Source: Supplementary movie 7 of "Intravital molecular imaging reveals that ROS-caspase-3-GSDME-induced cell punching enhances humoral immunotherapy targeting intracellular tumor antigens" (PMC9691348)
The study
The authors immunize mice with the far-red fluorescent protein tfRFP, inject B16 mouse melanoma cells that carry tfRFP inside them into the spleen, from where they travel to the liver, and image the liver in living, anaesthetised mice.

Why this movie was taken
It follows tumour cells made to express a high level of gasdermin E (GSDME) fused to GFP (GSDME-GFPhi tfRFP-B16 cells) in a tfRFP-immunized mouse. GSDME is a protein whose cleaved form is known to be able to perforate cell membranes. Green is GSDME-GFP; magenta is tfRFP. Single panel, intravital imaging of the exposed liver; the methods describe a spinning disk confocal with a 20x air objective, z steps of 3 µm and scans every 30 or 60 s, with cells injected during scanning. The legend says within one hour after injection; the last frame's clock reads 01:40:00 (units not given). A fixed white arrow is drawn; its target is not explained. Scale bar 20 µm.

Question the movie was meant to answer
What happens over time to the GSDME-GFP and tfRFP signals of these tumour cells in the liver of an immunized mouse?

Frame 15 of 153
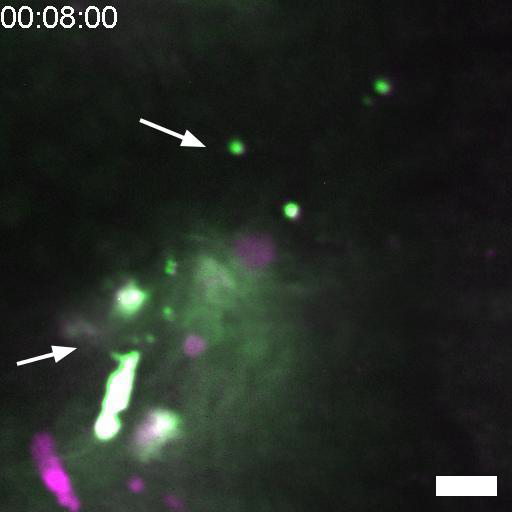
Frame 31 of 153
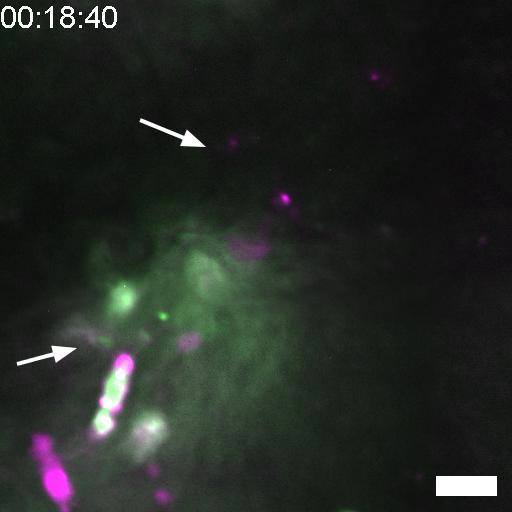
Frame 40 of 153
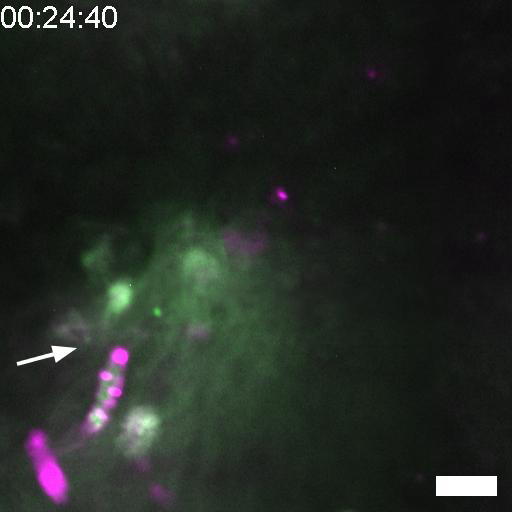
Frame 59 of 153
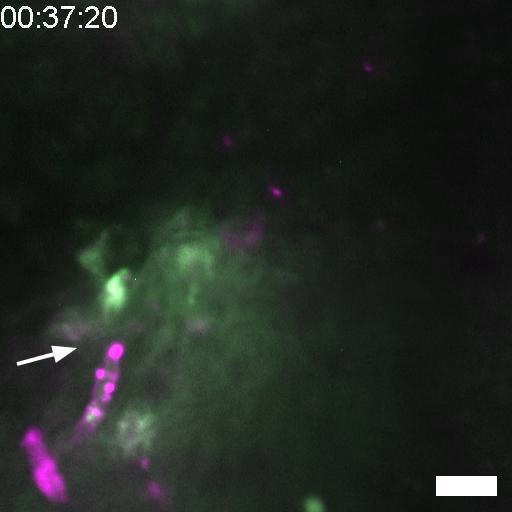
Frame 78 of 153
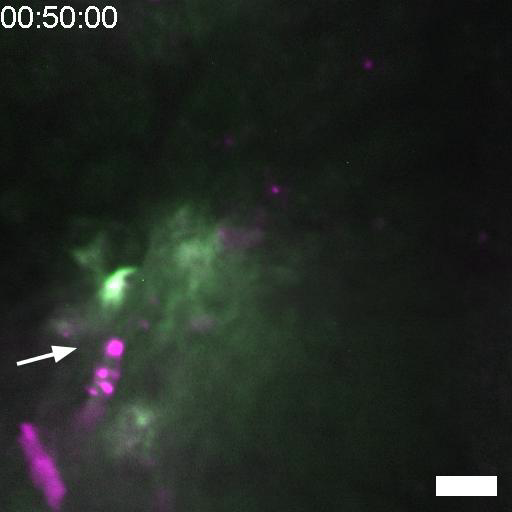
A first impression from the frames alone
Loss of GSDME-GFP runs along the elongated body from the end that bore the strands. Seen: the body becomes tfRFP-dominant first at the tapered tip (from about 00:13:20), the same end from which GSDME-GFP strands and beads had extended; the middle follows by 00:21:20-00:24:40, and the last clear patch lies at the opposite end until about 00:46:00. Inference: a cell with freely diffusing GSDME-GFP and one open membrane should empty almost evenly within seconds to minutes, so a polarised loss lasting half an hour suggests that the body is already divided by membranes, is being engulfed from one end, or is two cells in line failing in turn. Damage at the torn tip could have started it. Saturation hides early loss in the thicker middle and could exaggerate the direction.

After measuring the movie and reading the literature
Dying tumour cell empties unevenly, without a proven wave
One tumour cell stuck in the liver seemed to lose its green pore protein from one end to the other, but a thin tip in an overexposed picture and red protein gathering at that tip explain most of this; what remains, in that one cell, is that a rounded end bulb loses its green more slowly than the rest.

First, what cannot be shown: this is one cell (1 of 1 elongated double-positive body), overexposed, with no membrane, nuclear, macrophage or antibody label. No other movie I opened carries GSDME-GFP.

The cell lodges in the liver of an immunized mouse, lengthens into a rod, sheds green strands from its upper tip and turns from white to magenta. The first reader saw the change run from that tip to the far end over half an hour and suspected internal partitions.

The colour order is real: the tip is magenta by frames 22-24 and the opposite end stays green longest. A travelling front is not established. Green is clipped over most of the body until about frame 31, so a thin tip must look empty first. When the middle becomes measurable, its two segments fall together, 122 and 119 at frame 36 to 55 and 53 at frame 44. A uniformly fading, clipped copy of the cell gives most of the apparent sequence. Against this, the tip falls faster than that copy at frames 24-32, and one version of a lag fit gives the tip a lead of 1.7-3.7 minutes, though the fit is unreliable. A short tip lead therefore stays open.

The magenta tip is also a gain of red: 89 to 188 while green falls, as a round red body appears over or beside the green taper. In immunized movie S2 one rod-like cell also breaks into red beads, with segments differing by roughly a minute at most; two non-immunized movies lack this pattern. The paper shows that such microparticles bind IgG; that the bodies here do so is untested.

What survives concerns the lower bulb, set off by a constriction from frames 10-11. Tracked, it loses green at 0.051 per frame against 0.129 in the rod at frames 36-40, and 0.047 against 0.071 at 40-44. But its loss does not begin later: its total was already falling by frames 20-34. It empties more slowly, not in turn. A narrow neck or a second cell would both fit.

The paper states the GFP loss with tfRFP particle formation and prints this cell in Figure 6F, where the magenta tip at 14 min and the whitish lower end at 30 min are visible but not discussed. Protein loss over minutes from gasdermin-permeabilised cells is known in culture. The finding is a detail of a reported event: its headline direction is mostly saturation plus red clumping, and the slower bulb is one case.

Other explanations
(a) True tip-first front from the torn tip: about 20%. For: strands and beads left from that tip (frames 13-21); the tip runs ahead of the uniform model at frames 24-32; the lag fit without floor gives 1.7-3.7 min. Against: middle segments in step; no half-hour front once unsaturated.
(b) Two cells in line, failing differently: about 35%, overlapping with the best explanation. For: constriction, slower bulb. Against: one smooth rod at frames 9-10; both parts were losing green in the same period.
(c) Engulfment from one end: about 8%. No macrophage label; no moving boundary in unsaturated frames.
(d) A separate tfRFP-only particle over the tip: about 20%. For: the red sphere appears within about 2 frames beside or over the taper, and red-only objects exist in the field. Against: more red bodies form along the rod by frame 40.
(e) Bleaching, focus or drift as main cause: under 5%; references change less.

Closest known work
PMC9691348 (source; opened in passages): same cell, same GFP loss with tfRFP particles. Left as new: only the slower bulb and the measurement that the middle of the rod falls in step, in one cell.
PMC10611922 (nearest other paper, opened in passages): soluble proteins of all sizes leave macrophages in GSDMD pyroptosis, with membrane integrity lost from 10 min; same loss over minutes, but bulk culture and GSDMD, no spatial order.
PMC12875121 (opened in passages): intravital gasdermin injury in mouse liver; hepatocytes and GSDMD-NT mRNA, not trapped tumour cells.
PMC5682879 (abstract opening only): permeability and lysis are separable.
A search for a spatial wave of protein loss found no match.

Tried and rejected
Body-axis kymograph: looks tip-first, but green is clipped early and tracking loses the lower body after about frame 61. Censored Gaussian fits: many values at the bound. Synthetic delayed front with pure exponential decay: uninformative, since delay leaves the rate unchanged. Lag fit: with no floor recovers synthetic leads within 1 frame; with a free floor fails on one of four; gives the bulb an impossible lead. "Bulb empties in turn" (my first draft): narrowed to "more slowly" after tracking it. "No leading end" in S2: narrowed, a short spread is measurable. Tip sphere size: clipped, not used.

